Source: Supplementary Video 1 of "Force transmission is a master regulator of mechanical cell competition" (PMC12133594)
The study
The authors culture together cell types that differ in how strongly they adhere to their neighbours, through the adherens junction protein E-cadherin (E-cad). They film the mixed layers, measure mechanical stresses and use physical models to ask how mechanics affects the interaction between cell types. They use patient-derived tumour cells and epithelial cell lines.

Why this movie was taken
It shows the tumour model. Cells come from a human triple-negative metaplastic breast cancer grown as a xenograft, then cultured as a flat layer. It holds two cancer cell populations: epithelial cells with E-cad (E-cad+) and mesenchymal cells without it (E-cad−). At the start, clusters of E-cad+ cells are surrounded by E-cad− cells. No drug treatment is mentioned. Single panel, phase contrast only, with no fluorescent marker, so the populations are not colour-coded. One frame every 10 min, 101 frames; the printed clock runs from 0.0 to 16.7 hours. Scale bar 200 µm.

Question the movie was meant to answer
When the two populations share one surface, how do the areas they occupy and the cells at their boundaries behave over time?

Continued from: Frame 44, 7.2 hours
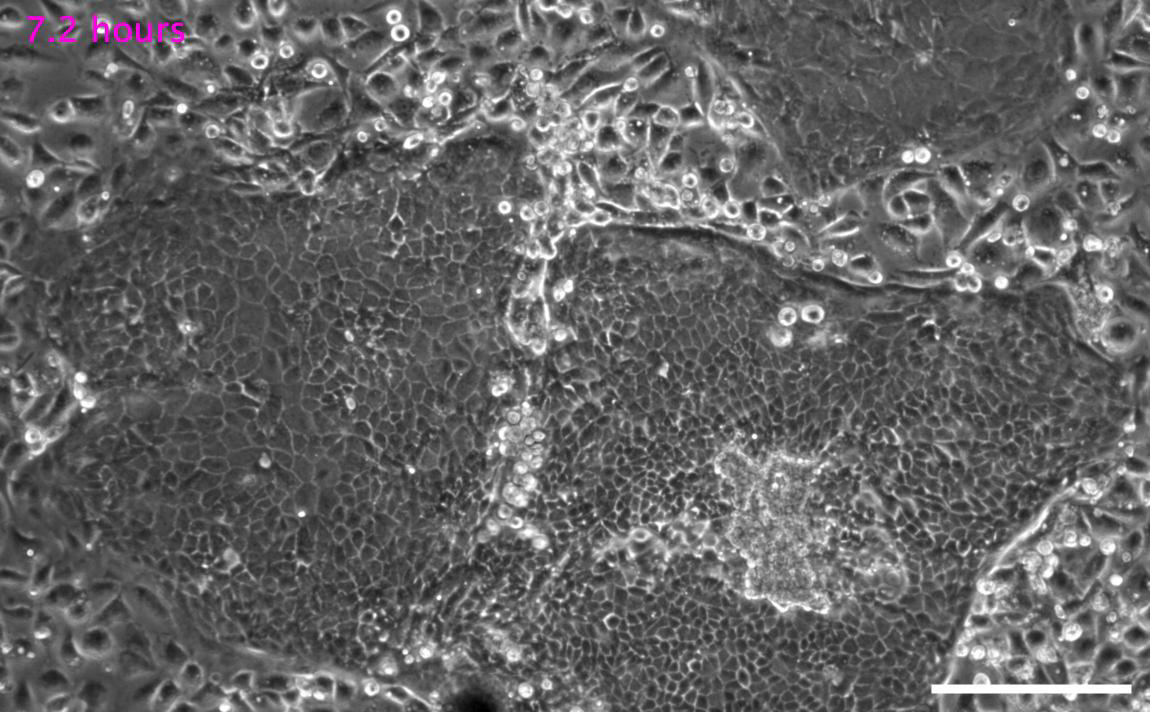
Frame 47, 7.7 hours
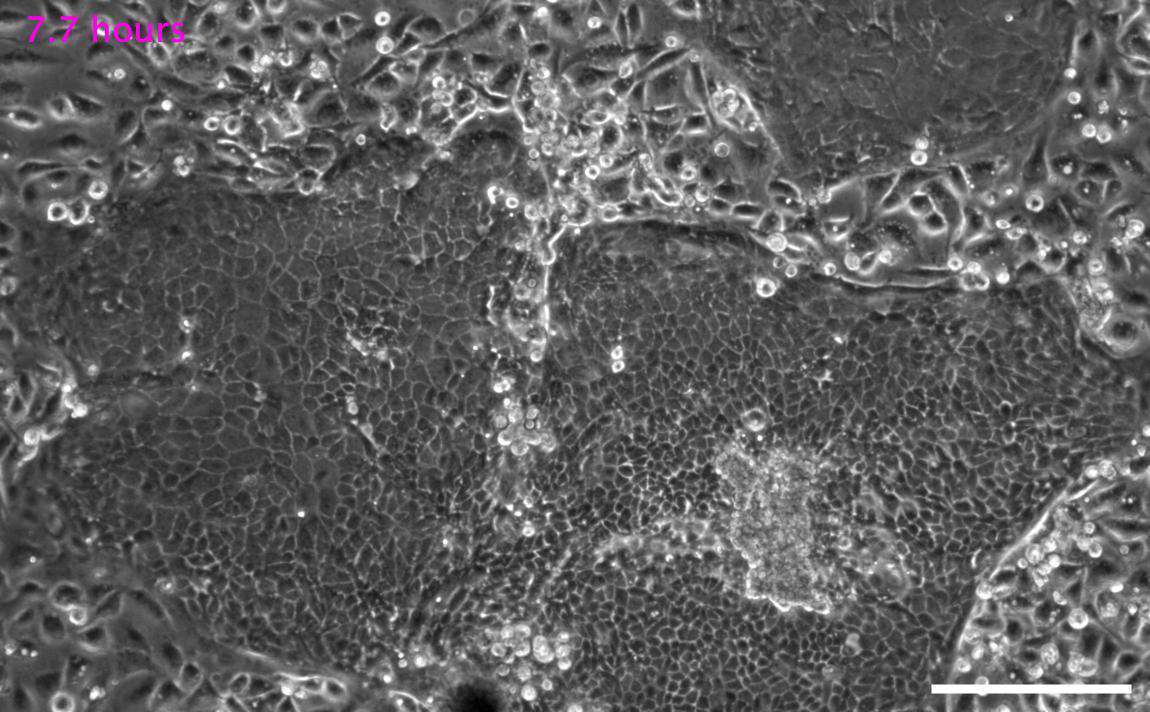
The loosely held round cells beneath the strip now split, and one group travels over the E-cad+ layer. The upper cells stay near the strip's lower end while the others move down along the island seam, roughly 80–100 µm per 10-minute step after about 7.3 hours. Intact cobblestone lies where they were, so this is strong support for cells resting on the sheet and being carried by fluid. Their passage is not evidence that the living border moved. The round trio also separates, and one cell comes to rest by the upper border.

The attached E-cad− strip keeps its lower end. Its inner wall toward the lower-right island draws into a straighter, continuous line while the opposite wall becomes indistinct, so whether the pocket is still narrowing is unclear. The lower-right island gains at most about 10 µm along its arched upper border and lower outer front: slow, cohesive expansion continues.

The flap beside the rough patch vanishes and reappears, so the earlier clearing was probably tethered material shifting rather than being lost.

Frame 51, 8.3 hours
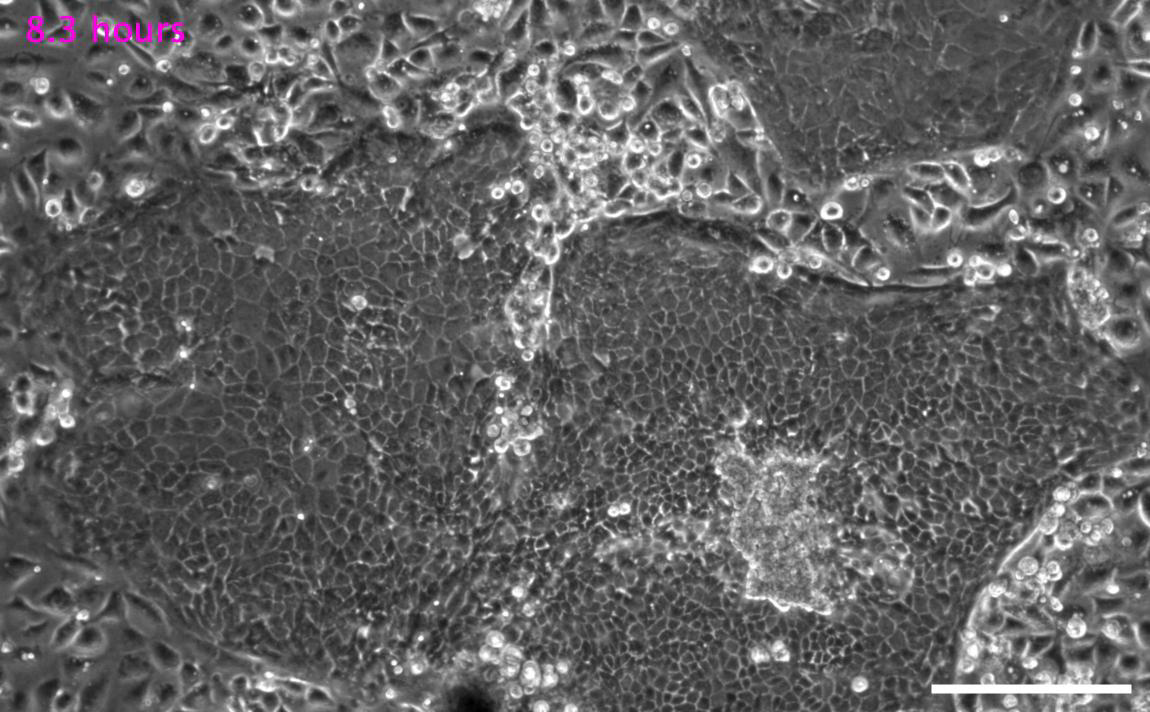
The E-cad− strip between the two large islands contracts or is squeezed into a teardrop-shaped pocket. Its side facing the left island, indistinct before, returns as a bright outline closer to the opposite wall, narrowing the widest part by roughly 10–15 µm. Its lower end stays where it was. This settles in favour of lateral narrowing, although pressure from the sheets and cohesion among the trapped cells could both round the pocket.

The lower-right island's arched border advances about 5–10 µm without breaking. Just beyond the arch, E-cad− cells become narrower and more oblique along the border, consistent with guidance or compression. Farther along, the third E-cad+ island, which faces this border across a band of E-cad− cells, starts to draw its lower margin back by about 5–7 µm, so not every E-cad+ edge gains ground. One bright round cell crosses some 60–70 µm of E-cad− territory in about 20 minutes, then stops, while the lower outer front gains about 5 µm.

Round cells keep travelling over intact cobblestone: a pair ends about 150 µm farther down the lower-right island. Surface transport therefore continues faster than border expansion.

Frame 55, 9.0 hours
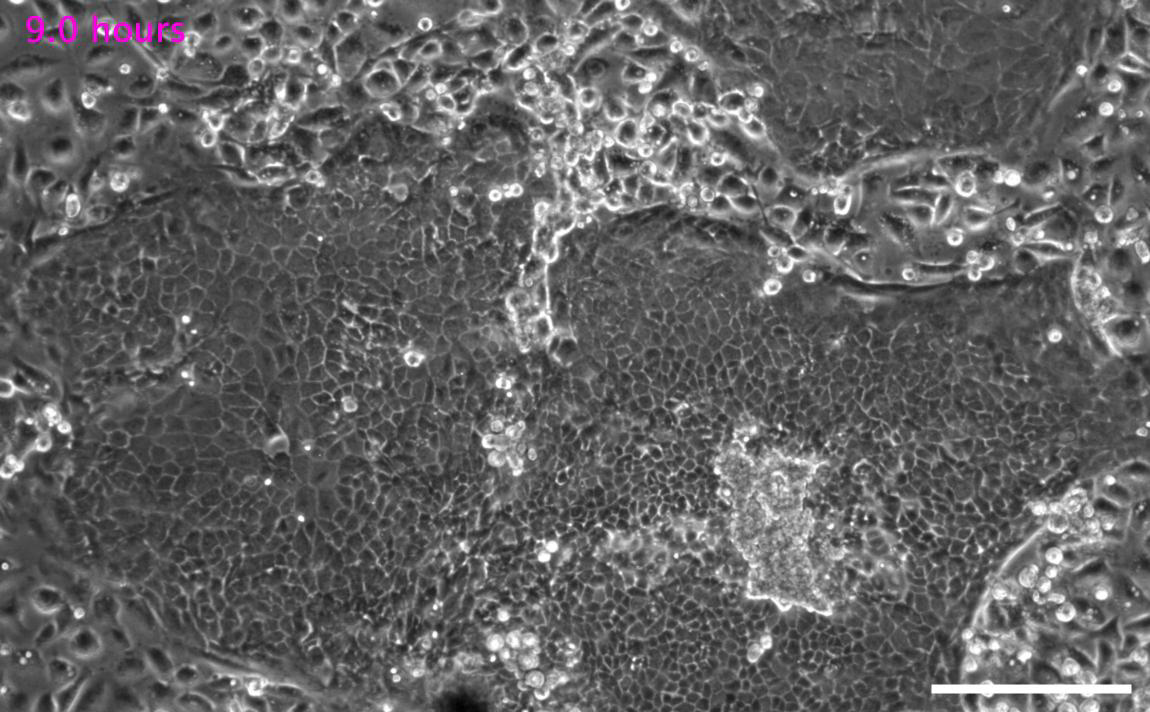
The E-cad+ borders mostly hold, while the trapped E-cad− cells change shape. Against the lower-right island's nearly stationary arch, neighbouring E-cad− cells become shorter, rounder and more closely packed, so the oblique alignment I noted did not last. Crowding would fit, but so would weaker substrate attachment or stronger cortical contraction. The lower outer front also stays within about 10 µm of its place.

The strip's neck thickens again with bright angular outlines, while its straight wall against the lower-right sheet persists. Narrowing is therefore not steady. From about 8.7 hours, one broader cell becomes distinct just outside this wall's lower end. It could be an E-cad− cell slipping from the pocket or an E-cad+ neighbour changing shape.

Loose round cells still travel over intact cobblestone: one pair jumps about 80 µm in 10 minutes. Another small group seems to reach the rough patch's lower edge and return, suggesting sloshing fluid over directed migration.

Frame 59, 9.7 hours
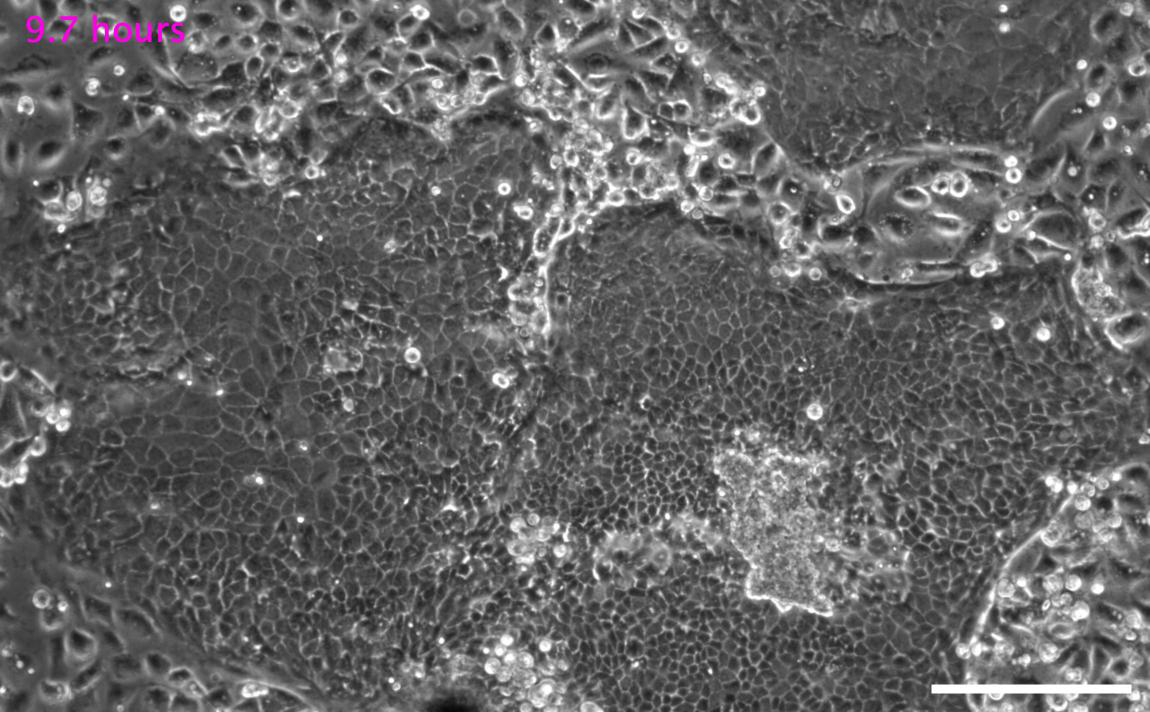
The E-cad+ sheets hold their borders within about 10 µm and keep pinching the trapped E-cad− cells. The strip's neck draws back into a thin cord, and its lower end retracts about 10 µm, so the thickening I noted was temporary. The broad cell outside its wall flattens and blends into the cobblestone, which favours an E-cad+ neighbour over an escaping E-cad− cell.

Beyond the lower-right island's upper border, E-cad− cells that were spindle-shaped become shorter and oval inside a smoother, lens-shaped pocket. The lower-right rim advances about 5 µm on one side of it, while the third E-cad+ island draws back 5–10 µm on the other, so the pocket is displaced more than squeezed. The cells' own contraction, or pressure passed through them, could round them.

Within the lower-right sheet, one cell rounds and brightens near 9.3 hours, then shrinks without visible daughters while its neighbours stay closed around it. Extrusion or death now seems likelier than division.

The detached clump jumps about 110 µm in 10 minutes, pauses, then shifts again, staying together over intact cobblestone. Its cells therefore cohere but barely grip the sheet beneath.

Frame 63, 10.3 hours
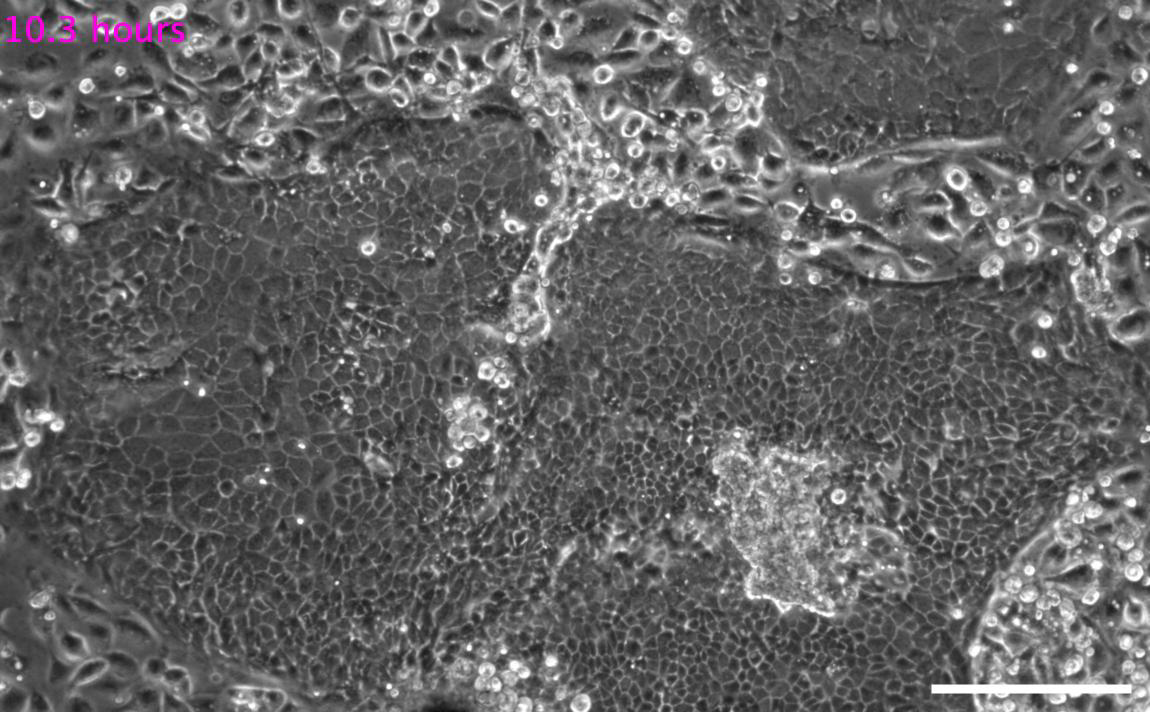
The lower-right and left E-cad+ borders stay within about 10 µm of their places, while the E-cad− cells they enclose keep changing shape. In the strip, the wall against the lower-right sheet, straight before, now curves around the lower end, closing it into a small rounded sac below a thin neck. The end retracts 5 µm at most, so cohesion and contraction among the trapped cells could explain the rounding as well as pressure from the sheets.

Beyond the upper border, the oval E-cad− cells become more angular and spindle-shaped. The pocket's far edge, the third E-cad+ island's lower margin, flattens and withdraws by up to another 10 µm, and smooth ground opens beside it. The ovals were therefore a passing shape, not evidence of steadily increasing compression. The third island may be pushed back or may be contracting; phase contrast cannot say.

The detached clump travels about 90 µm away from the strip by 10.0 hours, slows, then returns roughly 180 µm toward it within 10 minutes, still whole. This reversal over intact cobblestone favours fluid transport of mutually adherent cells. Its new position below the strip is not regrowth of the E-cad− territory.

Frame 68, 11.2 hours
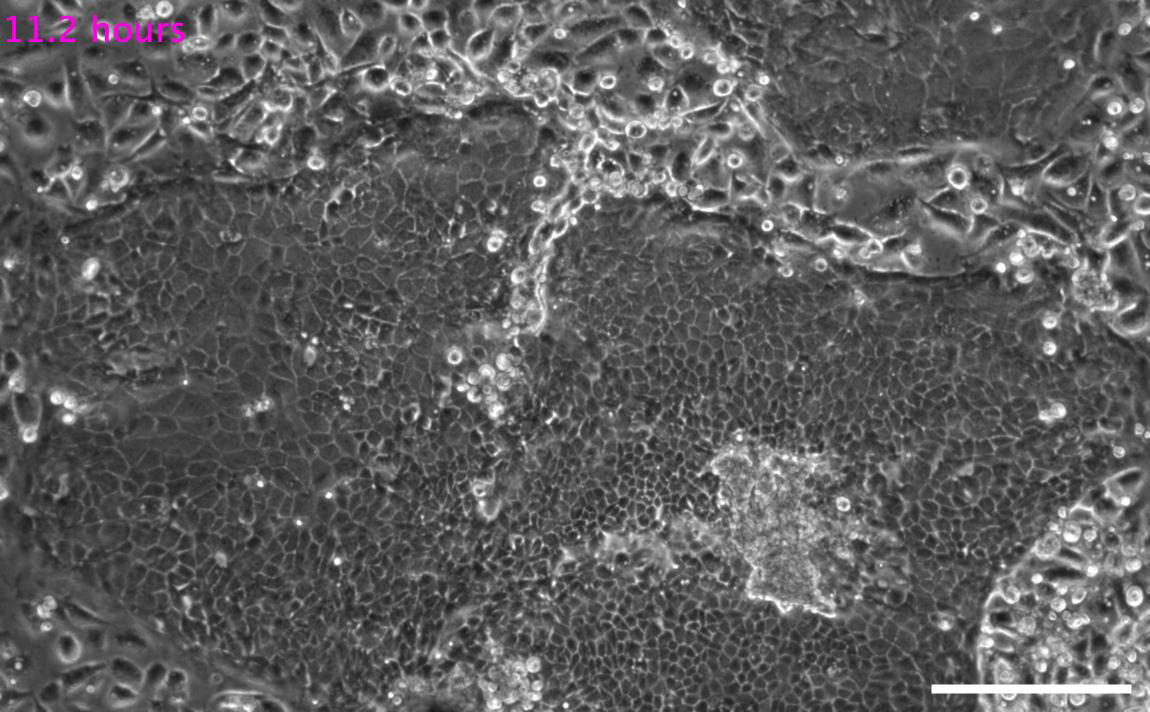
The E-cad+ sheets keep the E-cad− strip pinned between them without visibly pushing it further back. The rounded sac at its lower end opens: the hooked wall facing the lower-right island straightens, and distinct round cells stack along the opposite side. The closed outline was therefore temporary. Its trapped cells probably keep rearranging within a roughly fixed space, with no clear escape or retreat.

Elsewhere the sheets still gain ground. The smooth E-cad+ rim beneath the lens-shaped pocket advances about 7 µm, the lower outer front about 5 µm, and the left island's lower margin about 8 µm. On that island's outer side the E-cad− pocket narrows to a sliver with a few round cells at its edge. Away from these edges, E-cad− cells spread into angular or spindle shapes, both in the lens-shaped pocket and below the left island. Spreading at separate sites, even where borders advance, fits renewed substrate grip or relaxed contractility better than easing of pressure at one border.

The detached clump joins the smaller group near the strip, moving roughly 30 µm in the first 10 minutes, then mostly stays. Mutual adhesion probably holds it together, while its stop could reflect weaker flow or catching on the strip's end.

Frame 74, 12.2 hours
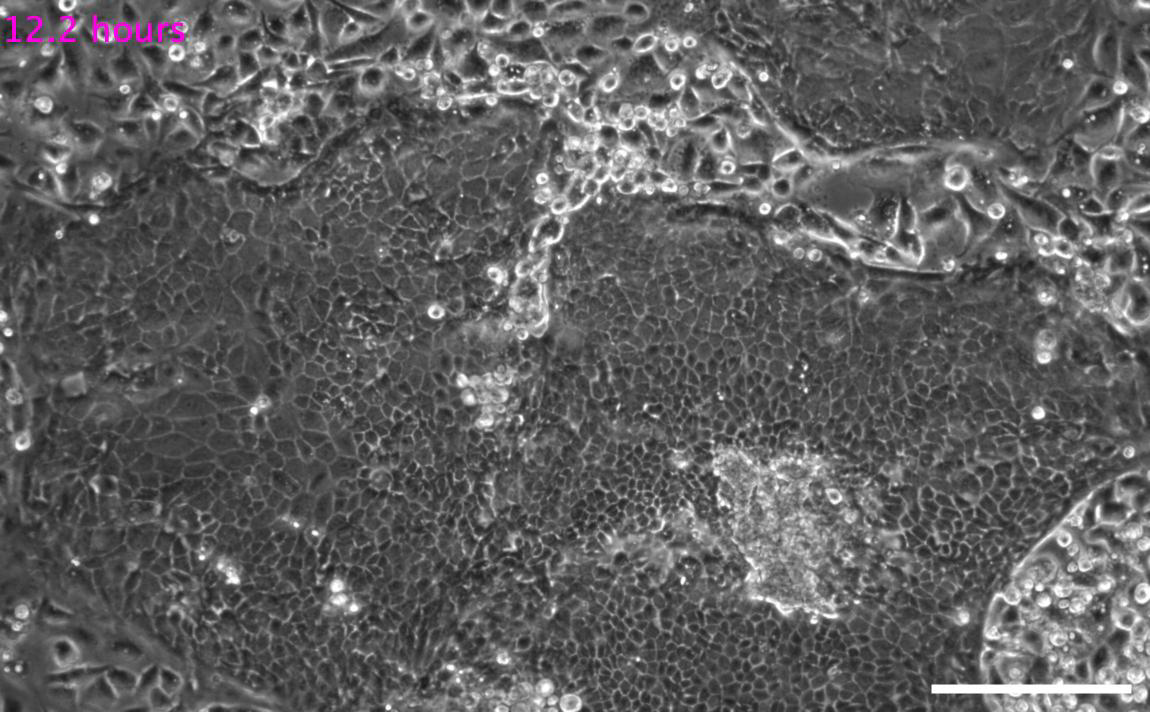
The E-cad+ sheets now smooth their boundaries and still gain ground, but unevenly. The lower-right island's upper border advances about 7–13 µm in an hour along most of its length, while its lower outer front, which sharpens into one smooth arc, has almost stopped. The left island's upper border, uneven before, resolves into a continuous scallop around a rounded lobe of E-cad− cells. Tension shared through E-cad junctions and a contractile rim would fit; E-cad− cells rounding up against the edge could also shape the scallop.

The trapped E-cad− strip keeps its length. Rounded cells line its blunt lower end below a thin, beaded neck, so they are rearranging in place. In the lens-shaped pocket, some E-cad− cells stay pointed beside broad, featureless ground, which could be a very thin cell or bare surface.

The detached clump compacts and stays within about 20 µm, supporting tethering near the strip. Round cells at the edge of the shrinking E-cad− pocket on the left island's outer side leave it at about 11.5 hours, and a small group, probably the same cells, crosses that island by about 50–110 µm per 10 minutes over unbroken cobblestone. E-cad− cells displaced from a closing pocket may therefore end up loose on top.

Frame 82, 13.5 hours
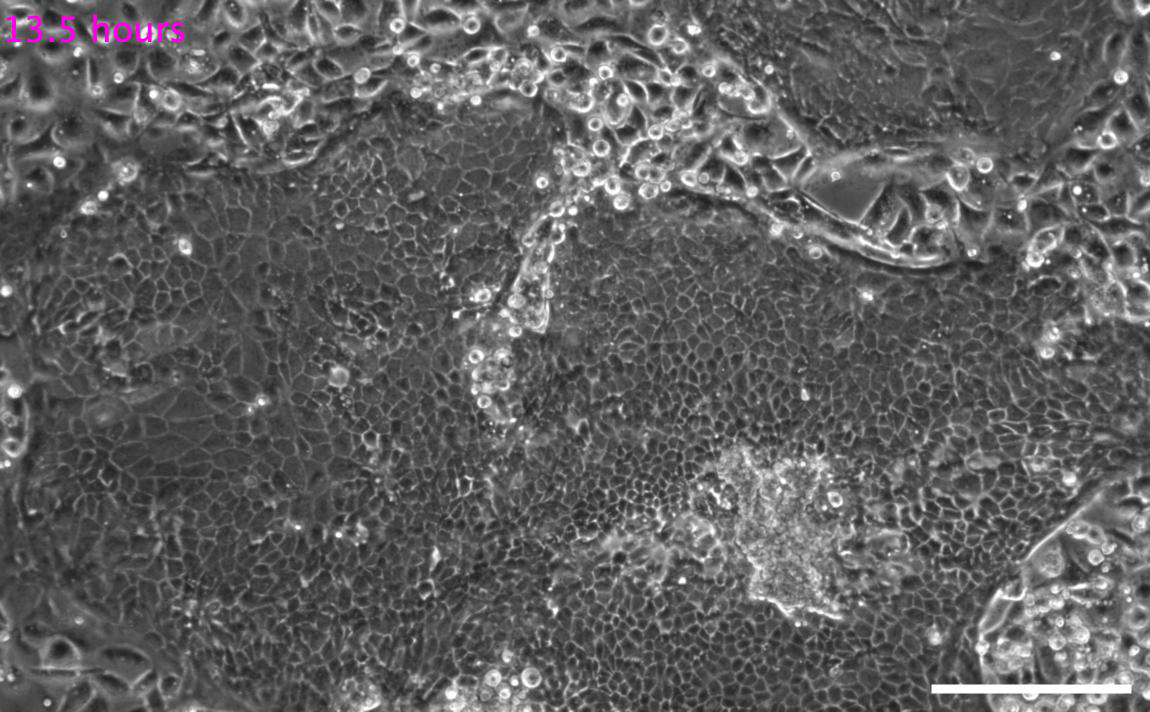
The E-cad+ sheets keep encroaching while the trapped strip is thinned again. The left island's upper border moves about 10–15 µm into E-cad− territory at the scallop, making it shallower, and the lower-right island's upper border gains about 8–12 µm toward the strip's mouth; its lower outer front hardly moves. The rim below the lens-shaped pocket straightens into a smooth arc of long, layered cells. Alignment under shared tension would fit, although E-cad− cells flattened against the edge could look similar.

From about 12.8 hours, the strip's neck draws from a row of rounded cells into a thin cord, while its lower end stays within 10 µm. At its mouth, crowded E-cad− cells spread into angular shapes with broader gaps, so they relax or regain grip even as the neck is pinched. Local confinement therefore explains this better than uniform compression.

The detached clump loosens and lengthens toward the strip. It only appears to extend that territory, since its round cells probably still rest on the sheet.

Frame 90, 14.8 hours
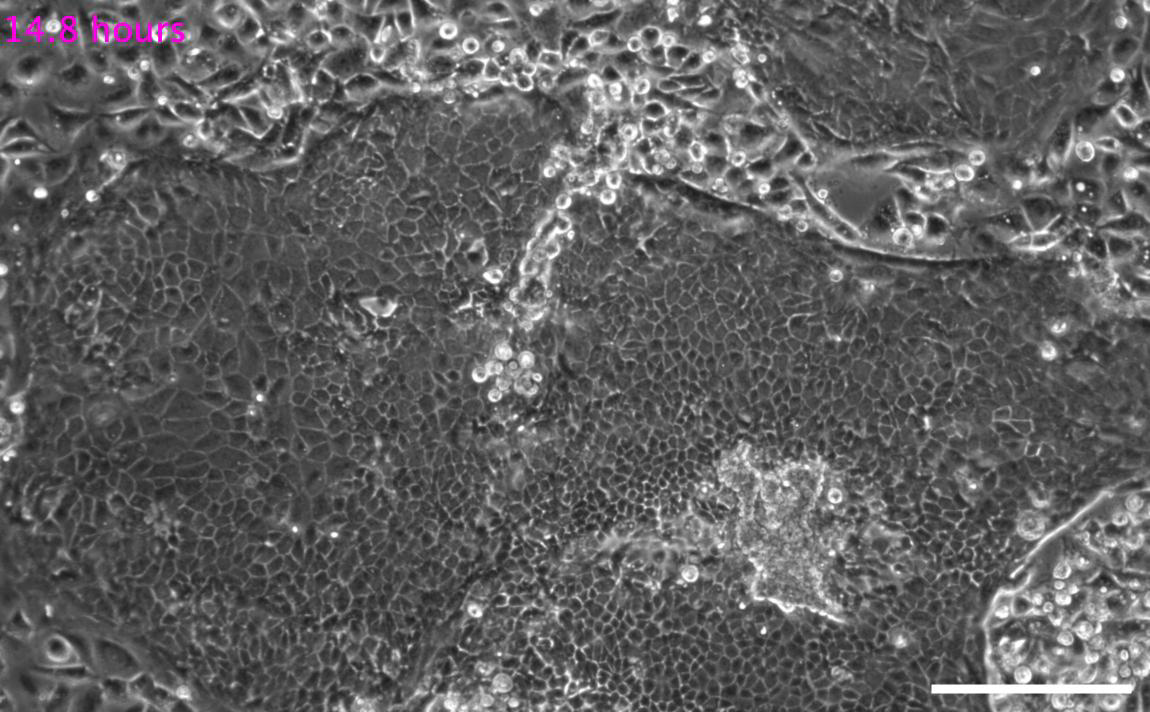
The E-cad+ sheets are again tightening around the E-cad− cells at the strip. The inner part of the lower-right island's upper border moves roughly 15 µm toward the strip's mouth, and its long, layered edge cells resolve into one smooth rim. E-cad− cells at the mouth, spread out at 13.5 hours, pack back into a crowded clump, so their relaxation was temporary. The strip's broad, square-cornered lower end narrows into a slim column and retracts only about 10 µm, so lateral squeezing or contraction of the trapped cells still fits better than emptying. Near the bright outer clump the sheet also gains ground, leaving a few round cells on cobblestone, while the lower outer front holds within 10 µm.

By about 14.0 hours, the detached clump draws into a compact rosette with a clear gap from the strip, which suggests mutual adhesion and confirms its earlier lengthening was not territory. A lone round cell crosses the lower-right sheet at 50–80 µm per 10 minutes, again implying passive transport on top.

